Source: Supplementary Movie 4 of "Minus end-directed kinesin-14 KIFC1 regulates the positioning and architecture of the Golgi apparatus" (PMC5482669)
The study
KIFC1 is a minus end-directed microtubule motor with an N-terminal tail, a coiled-coil stalk and a C-terminal motor domain. The authors ask whether it has a role at the Golgi apparatus in cultured human cells, and what each domain contributes, by expressing EGFP-tagged pieces of the protein.

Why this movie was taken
It belongs to a set following full-length and truncated KIFC1 in live cells. HEK293T cells were transiently transfected with the motor domain alone (residues 311-673) fused to EGFP and imaged about 24 h later at 37°C on a confocal microscope. Green is the EGFP fusion protein; there is no Golgi or nuclear marker. Single panel, 60 frames, 1 s apart, about 1 min in total; no scale bar or clock.

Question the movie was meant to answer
Where is the fusion protein in the cells, and does its distribution change over one minute?

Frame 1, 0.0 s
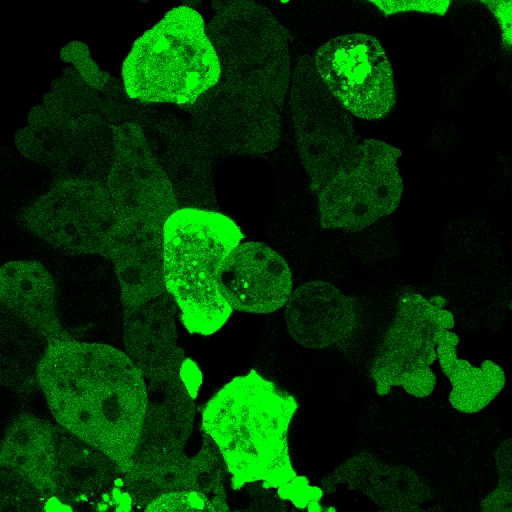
KIFC1 normally works as a dimer: its coiled-coil stalk pairs two motor heads, which use ATP to step or pull toward microtubule minus ends, while the N-terminal tail binds a second microtubule or, possibly, a cargo such as Golgi membrane. In interphase cells many minus ends gather near the centrosome and Golgi. This construct keeps the motor but lacks the tail and most of the stalk, so it is probably largely monomeric and poorly able to hold cargo or travel far. The experiment asks whether the motor alone can still find a particular place in the cell.

At the start, the fusion protein behaves mostly as a soluble pool. It fills most expressing cells evenly, with no clear microtubule pattern, and the round areas that exclude it are probably nucleoli or vacuoles. Expression varies widely between cells, as expected after transient transfection. Several cells also hold bright bodies: one has a large central cluster, a much brighter one has a few large lumps, and others have scattered puncta. Without a Golgi marker, these could be Golgi-associated protein, lysosomes or overexpression aggregates. The brightest cells saturate the detector, which could hide further clusters.

At least three cells carry rounded blebs: one with a lobed extension, the brightest with a beaded chain, and a dim one with a scalloped margin and a short stalked lobe. The fusion protein fills them all, so cytosol has evidently entered, probably pushed by cortical contraction where membrane has detached from actin. These cells may be stressed or dying, but one frame cannot settle this.

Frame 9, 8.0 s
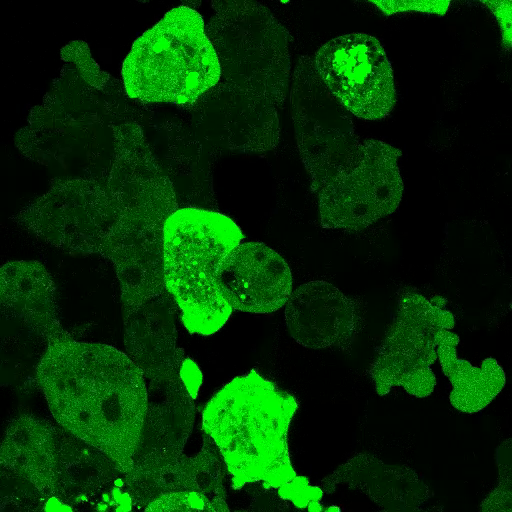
The blebbed cells are still remodelling their surfaces, while the fusion protein keeps the same distribution in the other cells. One lobe of the long extension pushes its tip slightly outward, deepening the notch beside it, while neighbouring lobes hold their edges, so this is local reshaping rather than drift of the cell. The end bleb of the brightest cell's chain more than doubles its visible section, and a bleb on the dim scalloped cell also advances. Three cells blebbing at once suggests a shared stress or culture state rather than a peculiarity of one cell. Cytosol has probably been pushed into weakly supported patches of membrane. The fusion protein fills each reshaped tip evenly, as a freely diffusing protein would, with no sign that the motor drives the change.

Elsewhere, the larger puncta and clusters keep their positions, and the soluble pool gathers at no new site. Stable aggregates or anchored organelles would both look like this. Clusters of full-length KIFC1 with tubulin move about 9 µm per minute in vitro (PMC6037785), or just over 1 µm in this interval, so eight seconds cannot exclude short movements. Faint cells dim by only about 2-5% while the compressed file also loses grain, too little to call bleaching or redistribution.

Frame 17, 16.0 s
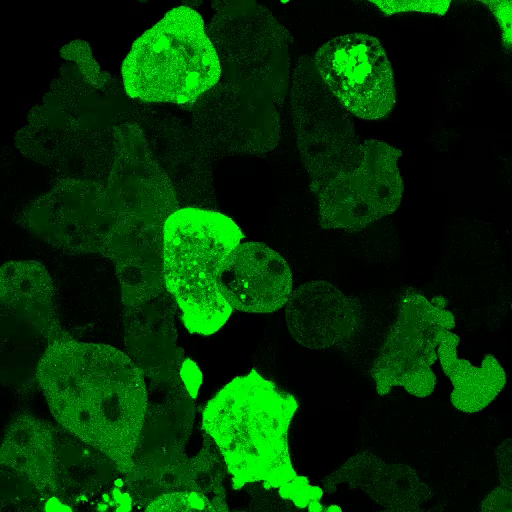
The lobe at the end of the blebbed cell's extension keeps advancing. Its tip pushes further out and narrows from a blunt dome to a finger, while the notch floor beside it stays almost fixed. Growth limited to the tip suggests that cytosol is still entering a compliant patch of membrane while the neighbouring cortex or attachments hold. Blebs commonly expand for about 10-30 s before a cortex reforms (PMC4632591), so an advance lasting 16 s still fits ordinary inflation. The narrowing is less typical, and actin or a pull from an unlabelled neighbour could contribute; without an actin or membrane marker, the cause stays open. The fusion protein fills the new finger but is somewhat fainter near its tip, probably because the tip is thin or partly out of focus. The end bleb of the brightest cell's chain also keeps enlarging, though more slowly than before.

In the other cells, the main clusters and larger puncta keep their places, including those beside the dark vacuole-like spaces in the round cell. The motor fragment therefore shows no net collection at one site over 16 seconds, although exchange between soluble and clustered protein would be invisible here without photobleaching.

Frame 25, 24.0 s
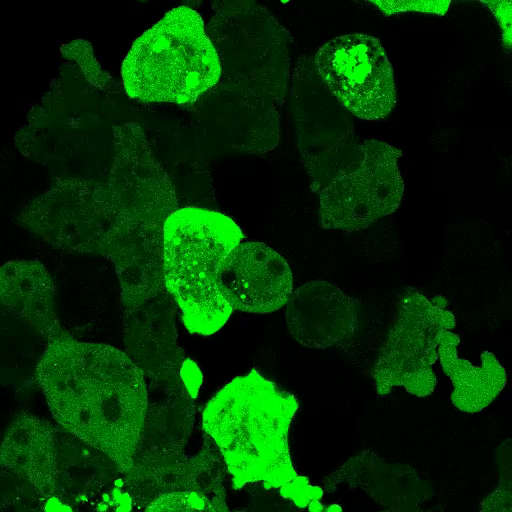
The finger on the blebbed cell's extension is now bending as well as lengthening. Its tip moves further out and leans over the notch, while its outer flank, the notch floor and the lobe's base stay nearly where they were. New membrane area is thus being added at the tip and on the notch side. Pressure could do this if the cortex is weakest there; uneven cortical tension, an actin-supported protrusion or a pull from an unlabelled neighbour would fit too, and one optical section cannot show how much of the finger has tilted into the plane. The fusion protein fills the finger but is about a fifth fainter near its tip than in the lobe, probably because the tip is thin or partly out of focus; it does not build up there.

The brightest cell's chain still enlarges its end bleb slightly, while one flank of the beads nearer the cell draws in, as though some cytosol is shifting along the chain.

In the other cells, the soluble pool, clusters and larger puncta keep their arrangement. The motor fragment still shows no net gathering at a perinuclear site after 24 seconds.

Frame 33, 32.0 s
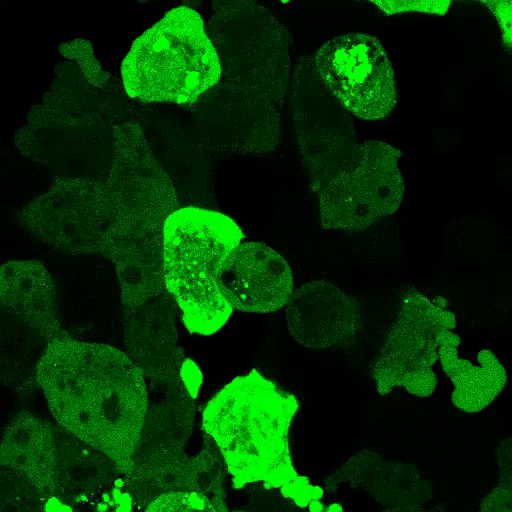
The finger on the blebbed cell is now swelling at its end. Its tip still creeps outward, but the larger change is sideways: the end rounds into a knob that overhangs the notch, while the finger's base and the notch floor barely move. A rounded head on a narrower base is what cytosol under pressure would make when it enters compliant membrane beyond a stiffer, cortex-supported neck. This favours uneven bleb inflation, though actin-driven growth or tilting into the focal plane remains possible. The source may be the cell itself: since the start the extension's section has grown by about 9%, while that of the cell body has shrunk by about 3%. The formerly faint tip regains much of its signal, supporting the idea that it was thin or out of focus rather than depleted of motor.

The dim scalloped cell also pushes a marginal bleb outward, and the head of its stalked lobe starts to lengthen sideways.

In the other cells, clusters and larger puncta stay in place and the soluble pool forms no new focus, so the motor fragment still shows no net redistribution by 32 seconds.

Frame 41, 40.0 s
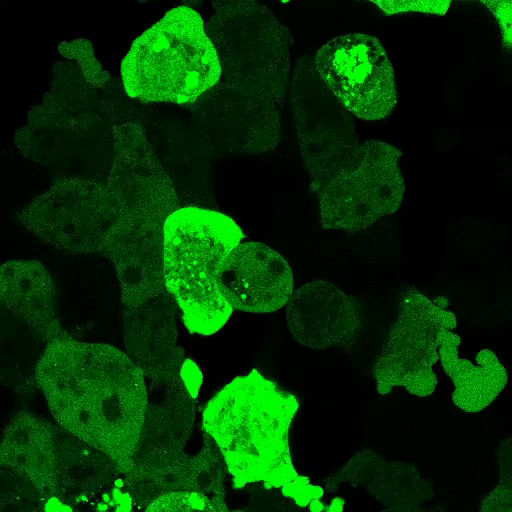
The brightest cell makes the largest change of this interval: the end bleb of its chain sends up a second lobe, first a faint edge and then a filled dome, and its visible section grows by about 70%. Its growth had almost stopped in the preceding seconds, so this looks like a fresh failure of membrane support beside an older bleb, with cytosol flowing in; the beads nearer the cell continue to lose a little width. A lobe rising from below the focal plane could look similar.

The finger on the other blebbed cell has nearly stopped lengthening and bulges only slightly further over the notch, with the floor almost unmoved. Stalled advance with continued rounding is what pressure and membrane tension would produce in a patch with little cortical support. Cortical actin may later reassemble and stop or retract a bleb, as in other cells, but no retraction is visible here. The fusion protein fills the head without enrichment, so soluble motor fragment is still simply following the cytosol.

In the other cells, the clusters, larger puncta and soluble pool remain in place. By 40 seconds the motor domain still shows no net movement toward a perinuclear site.

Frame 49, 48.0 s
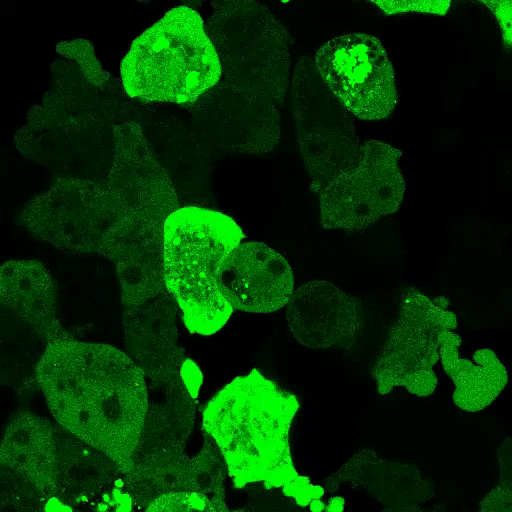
The blebbed cell with the long extension is still inflating the head of its finger, now almost wholly toward the notch. The head's inner side bulges further across and hangs lower over the notch floor, so the gap between them has closed to a narrow, slanted slit. The tip gains little, and the outer flank and the floor barely move. One-sided growth suggests that membrane is least supported on the inner face, while cortex or attachment restrains the outer flank; this fits bleb inflation better than an actin-driven tip. The two surfaces come close but do not visibly fuse. The fusion protein fills the enlarged head without enrichment, again following the cytosol.

The brightest cell's end bleb keeps growing more slowly, and the dim cell's stalked lobe lengthens a little further. A small round body also becomes visible at the pointed end of a bright, spindle-shaped cell fragment. It may be a new bleb or vesicle, or one rising into the focal plane; the fragment itself keeps its size.

Elsewhere, clusters and larger puncta stay put and the soluble pool forms no new focus, extending the absence of net motor redistribution to 48 seconds.

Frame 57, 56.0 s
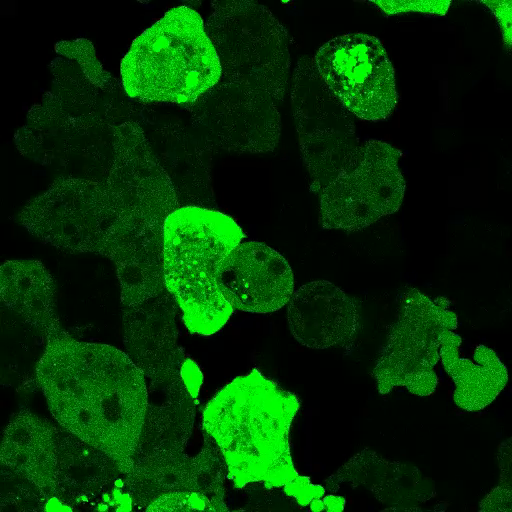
The blebbed cell has redirected the growth of its finger: the head stops spreading toward the notch and pushes outward again, mainly at its inner upper corner. Its inner side flattens and draws back very slightly, while the slit beneath stays open, so the two surfaces have not fused. The least supported patch of membrane has probably moved from the inner face to the tip. Pressure in a bleb with patchy, changing cortical support could do this, but actin assembly or tilting into focus could too.

The brightest cell inflates its end bleb more strongly: the visible section grows by about a third, and it spreads back toward the cell until it abuts the neighbouring bead. Growth that was directed away from the cell now runs sideways, so here too the yielding patch seems to shift. The small round body at the tip of the spindle-shaped fragment brightens further. The fusion protein fills each altered shape without enrichment, as a soluble protein should.

In the other cells, clusters, larger puncta and the soluble pool stay in place. Over nearly a minute, the motor fragment shows no net gathering near the nucleus, although exchange or Golgi association cannot be tested here without photobleaching or a marker.

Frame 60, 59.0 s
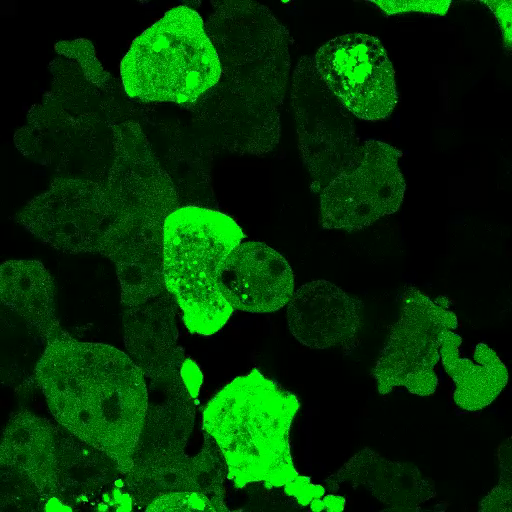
The blebbed cell keeps pushing its finger outward, but now through a smaller patch: the inner upper corner rises as a narrow knob, leaving a shallow shoulder on the outer side of the head. The head's inner face, the open slit and the notch floor hardly move. A small bulge rising from a larger one suggests that cytosol has found a new weak spot while the surrounding membrane holds, probably where cortex is thin or has not yet reassembled. Local actin assembly could make a similar knob, and only an actin marker would separate the two. Since the start, the extension has gained about 14% in section while the cell body has lost about 5%, as expected if the body supplies the fluid, although one plane cannot give volumes. The fusion protein fills the knob without enrichment. The brightest cell's end bleb nearly stops enlarging in these last seconds.

In the other cells, clusters and larger puncta stay in place and the soluble pool forms no new focus. Over the full minute, then, the motor fragment remains mostly diffuse, with stable bright bodies in some cells and no visible net transport. This fits a motor lacking its tail and most of its stalk, but brief microtubule binding, exchange with clusters and Golgi association remain untested here.

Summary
Full-length KIFC1 pairs two minus end-directed motor heads through its stalk, while its tail binds a second microtubule or possibly cargo. This construct keeps the motor but lacks the tail and most of the stalk, so it is probably largely monomeric and poor at sustained transport. From 0 to 59 s the fusion protein stays mainly diffuse in most expressing cells, with no clear microtubule pattern. Bright puncta and clusters in several cells keep their places, and brightness changes in faint cells are too small to interpret.

The clearest change is blebbing, in at least three cells. In one, a lobe of a long extension advances from 0 to 16 s, leans over a notch by 24 s, swells into a knob from 32 to 48 s, then turns outward again by 59 s. In the brightest cell, the end bleb of a beaded chain grows at first, slows, sends up a new lobe from about 34 s, and meets its neighbour by 56 s. A dim cell lengthens a stalked lobe and a marginal bleb. Pressure-driven bleb inflation is the likeliest cause, although actin assembly or movement through the focal plane remains possible. The fusion protein enters each new shape without enrichment, as a soluble protein would.

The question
The movie answers the question partly. At 0 s the fusion protein is mostly diffuse, with bright puncta or larger clusters in several cells. The frames at 16, 32, 48 and 59 s show the same arrangement, so there is no visible net redistribution in one minute; only cell shape changes clearly. Whether the clusters are Golgi, lysosomes or overexpression aggregates cannot be decided without markers. Exchange is invisible here, but in the paper's photobleaching movie of the motor construct a bleached part of a similar cluster regains at most about 6% of its loss by the end of the file, so such clusters are probably mostly immobile. Brief microtubule binding is not excluded, and slow transport might need longer filming. The construct's identity rests on file order, though similar clusters in that movie, and the nuclear exclusion seen in the ΔN movie but not here, support it.

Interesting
First, many dim cells show no dark nucleus, only small dark spots that are probably nucleoli or vacuoles, whereas the ΔN movie shows plainly dark nuclei. The fusion protein, about 68 kDa by calculation, therefore probably enters nuclei, although it lacks the tail, where KIFC1's nuclear import signal is reported (PMC6534603). ΔN also lacks the tail but keeps the stalk, so smaller size or loss of dimerization may matter. Confidence is moderate; a DNA dye and nuclear photobleaching would test it.

Second, large clusters occur both in a cell with modest diffuse signal and in a very bright one, while many cells lack them. Clustering may thus depend on cell state, such as stress or autophagy, as well as expression level, but the brightest cells are saturated and could hide clusters. Confidence is low; lysosome, Golgi and aggresome markers, at lower gain, would help.

Third, the bleb's growing region shifts within tens of seconds, and its extension gains about 14% in section while the cell body loses about 5%. Local loss and recovery of cortical support, fed by fluid from the body, would explain this. Confidence is high for the shape change, low for the cause. Actin and membrane markers in z-stacks, myosin inhibition, and an EGFP-only control with a death marker would separate cortical mechanics, apoptosis and construct effects.

